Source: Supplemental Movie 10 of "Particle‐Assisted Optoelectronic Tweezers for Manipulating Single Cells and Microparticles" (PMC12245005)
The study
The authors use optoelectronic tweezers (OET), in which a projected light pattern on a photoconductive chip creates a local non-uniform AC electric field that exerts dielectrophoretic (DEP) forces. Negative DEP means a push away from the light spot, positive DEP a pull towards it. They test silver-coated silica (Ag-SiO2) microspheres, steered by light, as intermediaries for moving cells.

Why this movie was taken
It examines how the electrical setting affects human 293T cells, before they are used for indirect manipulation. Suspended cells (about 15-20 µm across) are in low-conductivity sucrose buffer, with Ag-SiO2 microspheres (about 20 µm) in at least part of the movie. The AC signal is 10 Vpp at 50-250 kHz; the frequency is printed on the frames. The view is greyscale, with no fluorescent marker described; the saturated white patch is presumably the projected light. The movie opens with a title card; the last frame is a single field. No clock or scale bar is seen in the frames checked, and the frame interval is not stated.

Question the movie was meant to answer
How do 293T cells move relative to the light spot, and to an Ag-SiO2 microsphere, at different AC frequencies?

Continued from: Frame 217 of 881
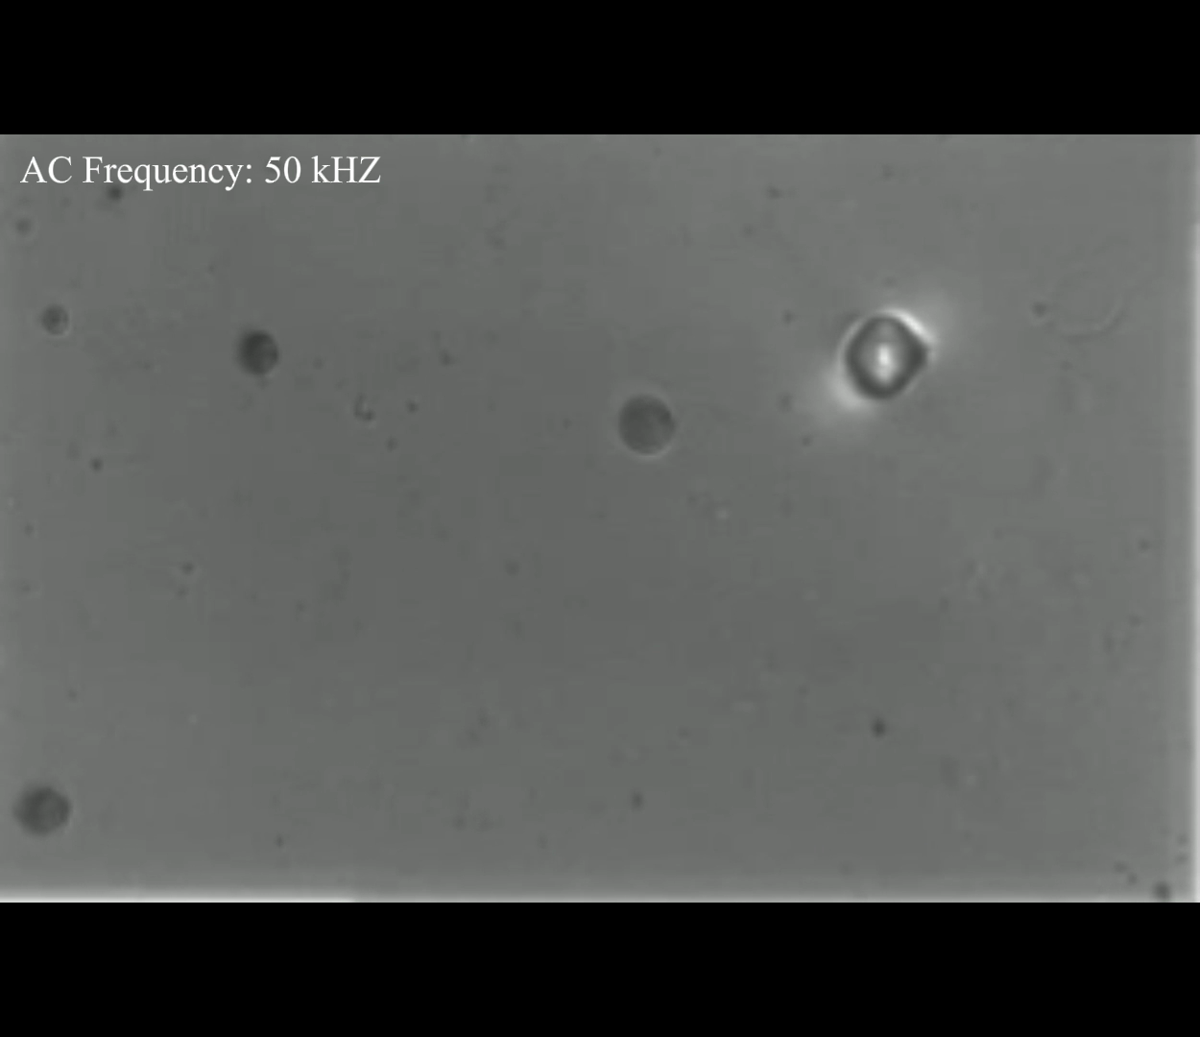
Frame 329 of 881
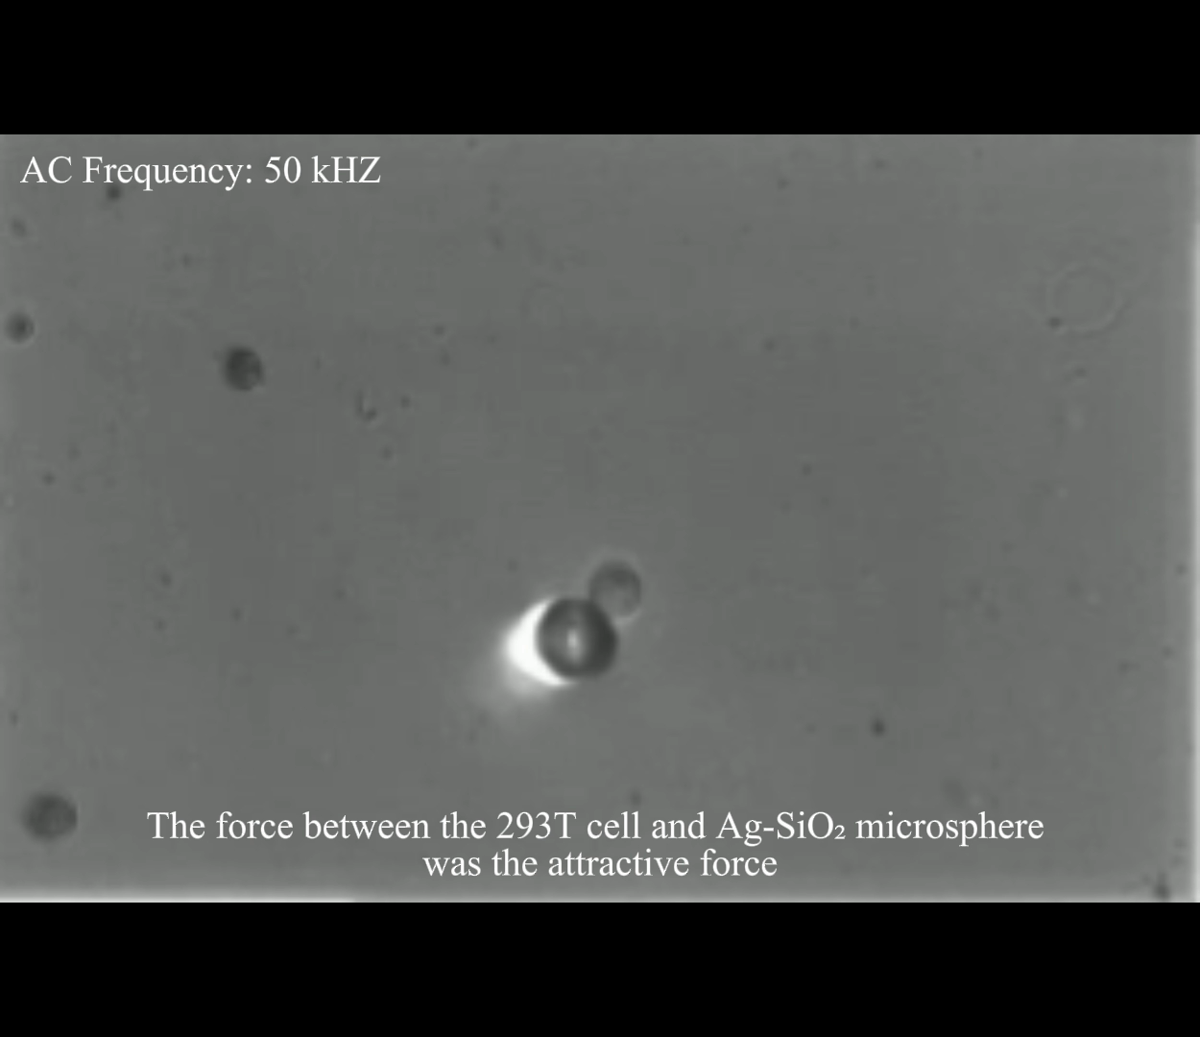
At 50 kHz the 293T cell becomes a passenger of the Ag-SiO2 microsphere while probably still repelled by light. The light-led microsphere crosses to the cell, which first retreats about one diameter, as expected with the bright edge facing it. They meet, and when the microsphere reverses with light on its far side, the cell follows, then trails through two further turns on the flank away from the light.

Probably, the strongly polarised microsphere weakens the roughly vertical field beside its equator, so a negative-DEP cell is drawn into that pocket; equivalently, opposite dipoles side by side attract, as simulated for unlike particles in a plane across the field (PMC6190311). This refines my first note: the microsphere concentrates field mainly at its poles, and its identity is now clear.

The towing rules out simple pushing, but adhesion after contact or drag from local flow could contribute. The cell's move around the microsphere could mean sliding or rotation of the pair. It stays round, without visible blebbing. The distant cells drift by half a cell diameter or so at most, along paths unlike the towed cell's.

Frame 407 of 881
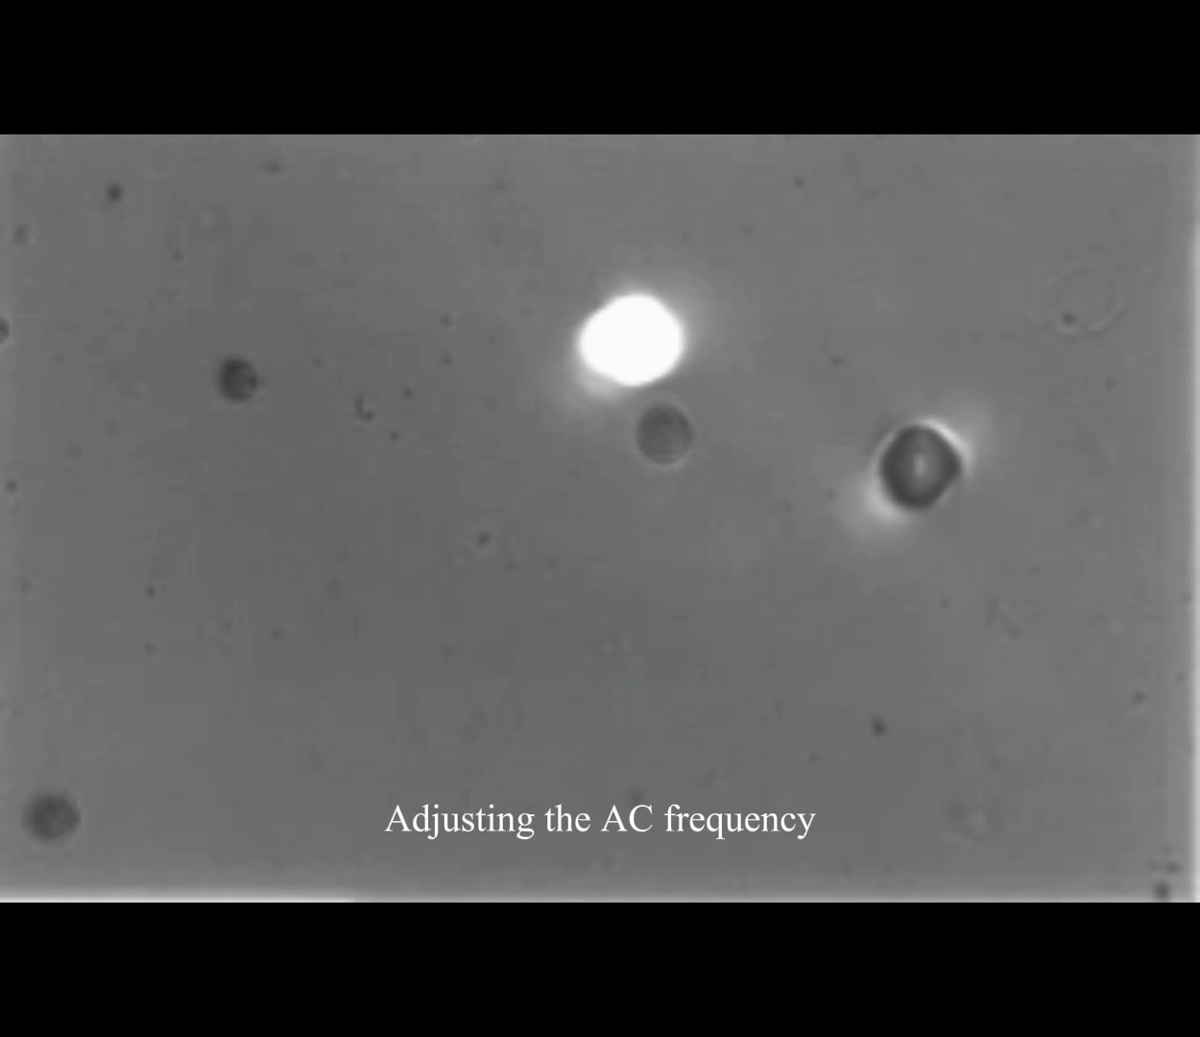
The 293T cell escapes the Ag-SiO2 microsphere, showing that the 50 kHz attraction is a weak, reversible hold. The cell first trails in contact through more turns, swinging round to stay on the flank away from the light. When the microsphere makes a longer run, the cell follows about two diameters but falls behind, opening a gap of roughly half a diameter. Viscous drag probably exceeded the dipole attraction, which drops steeply with distance. Clean separation weakens the earlier suggestion of firm adhesion after contact. The freed cell creeps less than another diameter after the departing microsphere and slows, as expected if attraction or wake flow fades.

A separate light spot then appears beside the cell, which has shifted about half a diameter away from it. That suggests negative DEP still acts, but the frequency label is gone and an edit cut is possible, so this cannot be assigned to 50 kHz. No pull towards light is visible yet. The cell remains round without blebbing.

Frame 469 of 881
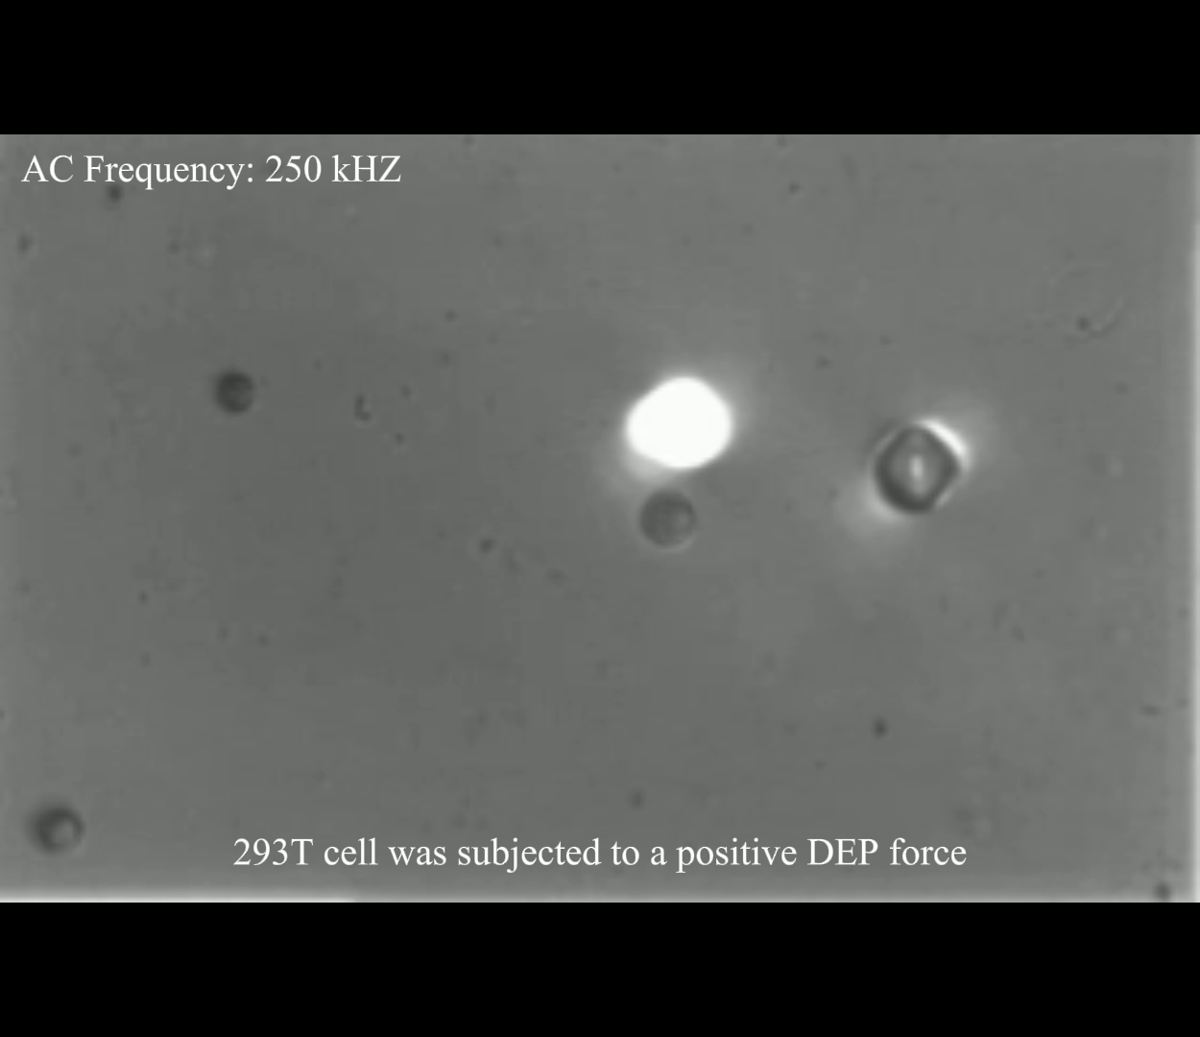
The 293T cell is still repelled at the start of the adjustment, then appears to lose most of that repulsion, but it is not yet visibly attracted. It first retreats from the light spot by about 1.3 diameters and keeps going after the spot stops, which strengthens the earlier reading of negative DEP, although the frequency was unlabelled. Its slowing is ambiguous: distance weakens the field gradient, and rising frequency weakens the polarisation contrast.

Once 250 kHz is shown, the cell still creeps outward, about twice as fast as the small distant cell drifts in roughly the same direction, so weak background flow explains only part of it. The spot then advances to less than half a diameter away without driving it off, unlike at the start. At this frequency current probably crosses the membrane capacitively and reaches the conductive cytoplasm, favouring positive DEP as captioned. However, the light moved to the cell, not the reverse, so the sign reversal is not yet demonstrated.

Another distant cell, beside a bright strip at the field's edge that is probably stray projected light, had hardly approached it. As the 250 kHz label appears it starts towards the strip, though so far no faster than the small cell drifts. The first cell stays round, without visible blebbing.

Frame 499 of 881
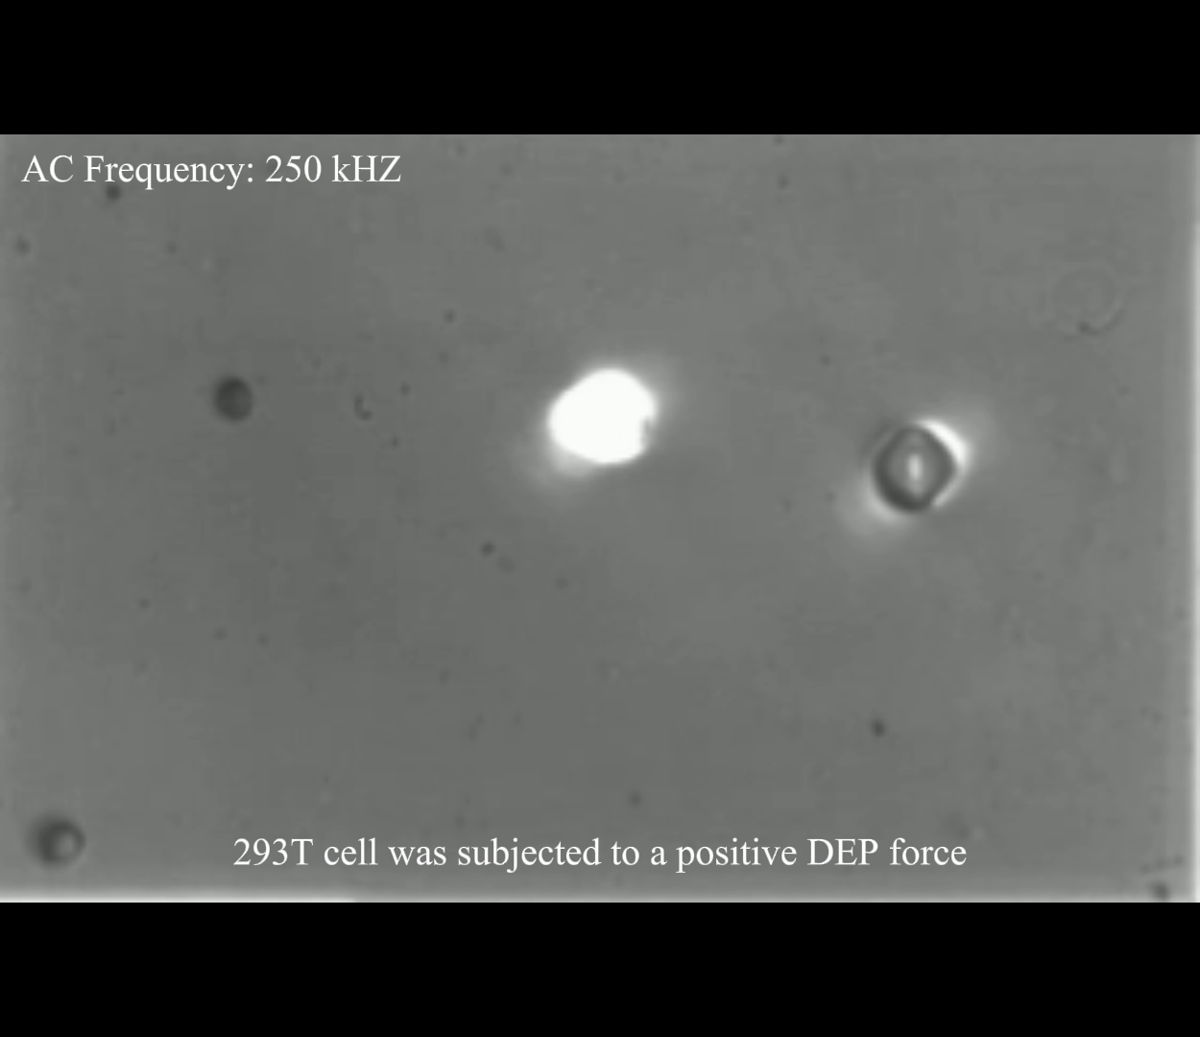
The 293T cell is now pulled into the light, so the sign of its response has reversed. At 250 kHz its membrane probably passes enough current capacitively to expose the ion-rich cytoplasm, making the cell more polarisable than the sucrose buffer and drawing it towards strong field (positive DEP).

As the spot edges closer, the cell hardly moves at first, then closes the gap with a quickening approach, as expected where the field gradient steepens. It merges with the spot's margin, lighting up as a bulge, and follows when the spot backs away and moves sideways. Its former place is empty, and a notch on the trailing edge probably marks the largely hidden cell.

This supplies the reversal missing from my last note. A second cell points the same way: the one beside the bright edge strip now moves towards it about twice as fast as the small distant cell drifts. Both distant cells move opposite to the captured cell's approach, which argues against bulk flow, though local inward flow near the light could contribute. Glare hides the cell's outline, so membrane damage cannot be judged. The microsphere stays put.

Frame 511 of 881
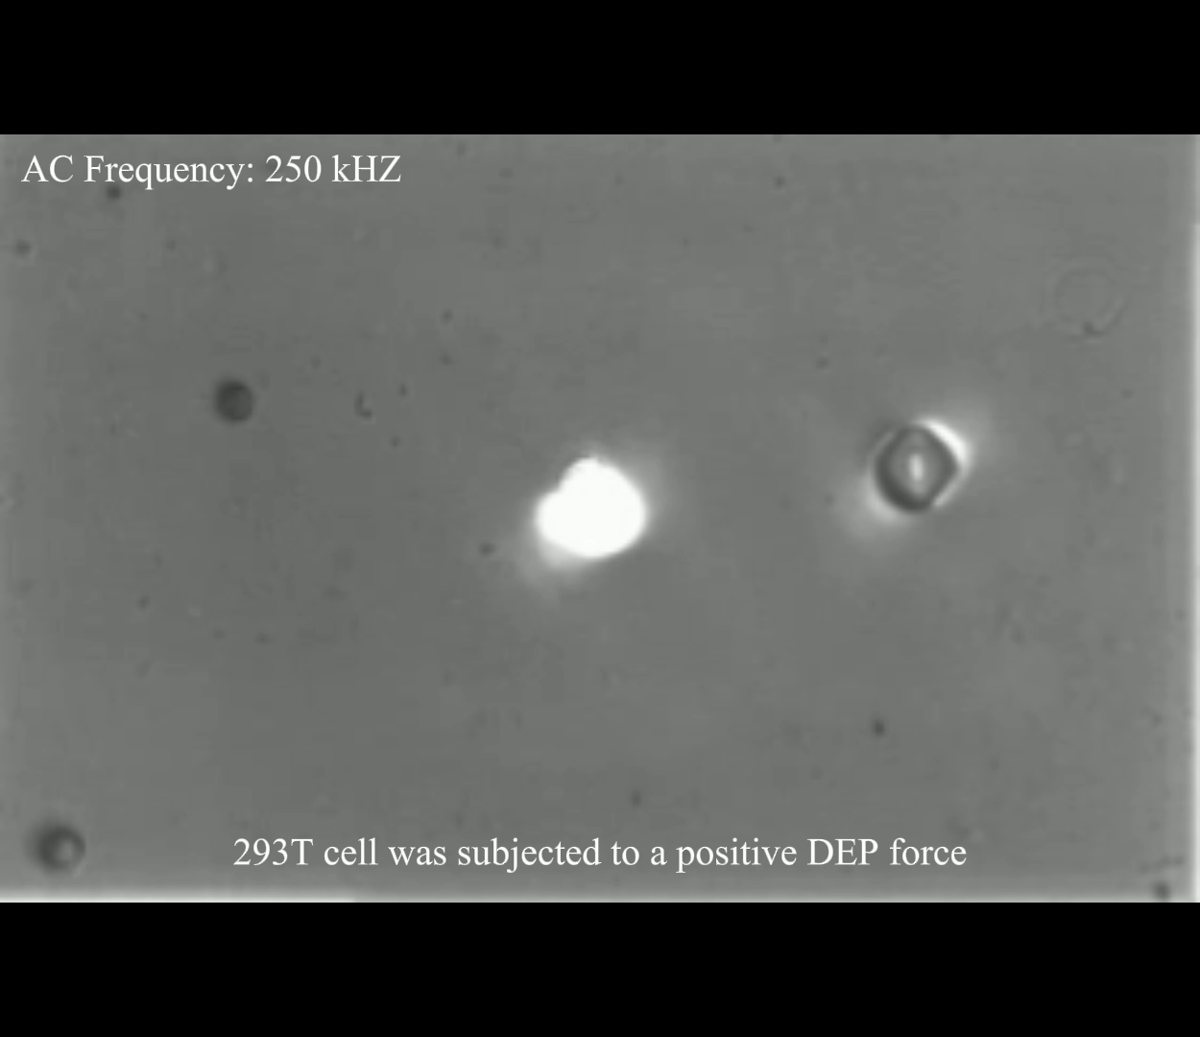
The 293T cell is now towed by the light at 250 kHz, held by an attraction that balances viscous drag. As the spot travels about two cell diameters, the cell follows and shifts around the margin to stay on its trailing side. It lags most during the run, when its rounded rim emerges behind the spot. Once the spot almost stops and edges sideways, the cell keeps moving inward and is largely covered again. A body with negligible inertia needs a continuing pull to do this, which fits positive DEP acting at the steep field gradient near the spot's edge.

The emerging rim supports the earlier reading that the notch was the cell. It also contrasts with the retreat ahead of the light at 50 kHz. Local inward flow could still help, but distant cells barely move, arguing against bulk current. The exposed rim is smooth, without visible blebbing, though glare hides the rest. Reversible capacitive coupling across an intact membrane remains the probable cause.

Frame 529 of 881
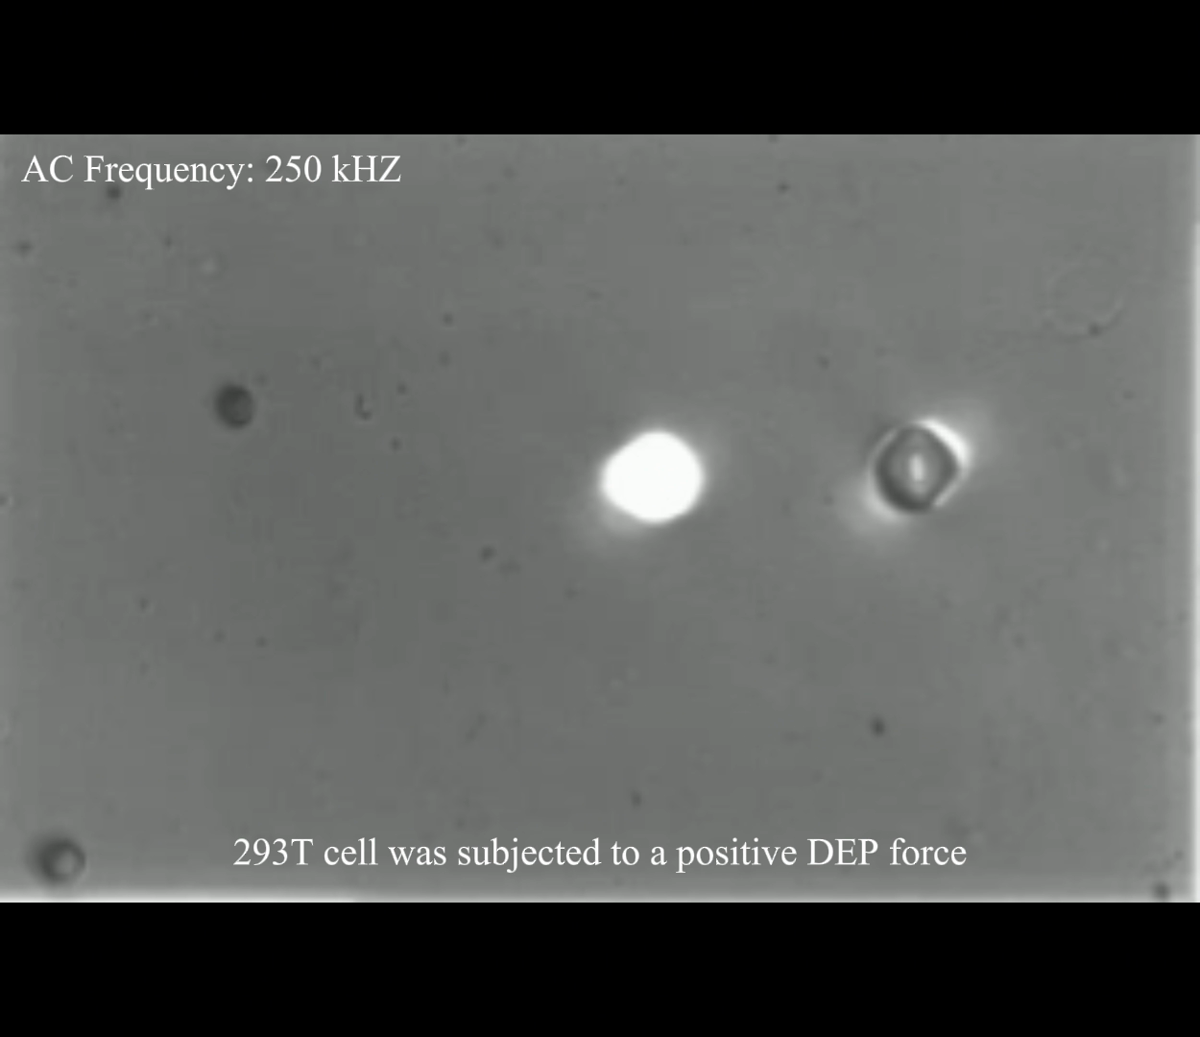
The 293T cell is still held by positive DEP at 250 kHz and now appears to settle fully inside the light rather than riding on its margin. After a brief pause, the spot runs roughly one and a half cell diameters toward the microsphere. The cell lags again, its bulge shifting to the trailing flank. Once the spot stops, the bulge shrinks until the spot is nearly round, and the path behind holds no stranded cell.

With negligible inertia, the cell needs a continuing inward force to do this. Its membrane probably still passes enough current for the cytoplasm to polarise strongly, so the cell moves up the field gradient until drag no longer pulls it off centre. Since glare hides it, its final position is inferred, and local inward flow could help.

The small distant cell drifts only slightly, and the microsphere, about three cell diameters from the spot, stays put, so the spot's pull remains local. The distant cell beside the bright edge strip keeps approaching that strip and quickens, as a second positive-DEP cell would. Membrane condition of the captured cell cannot be judged.

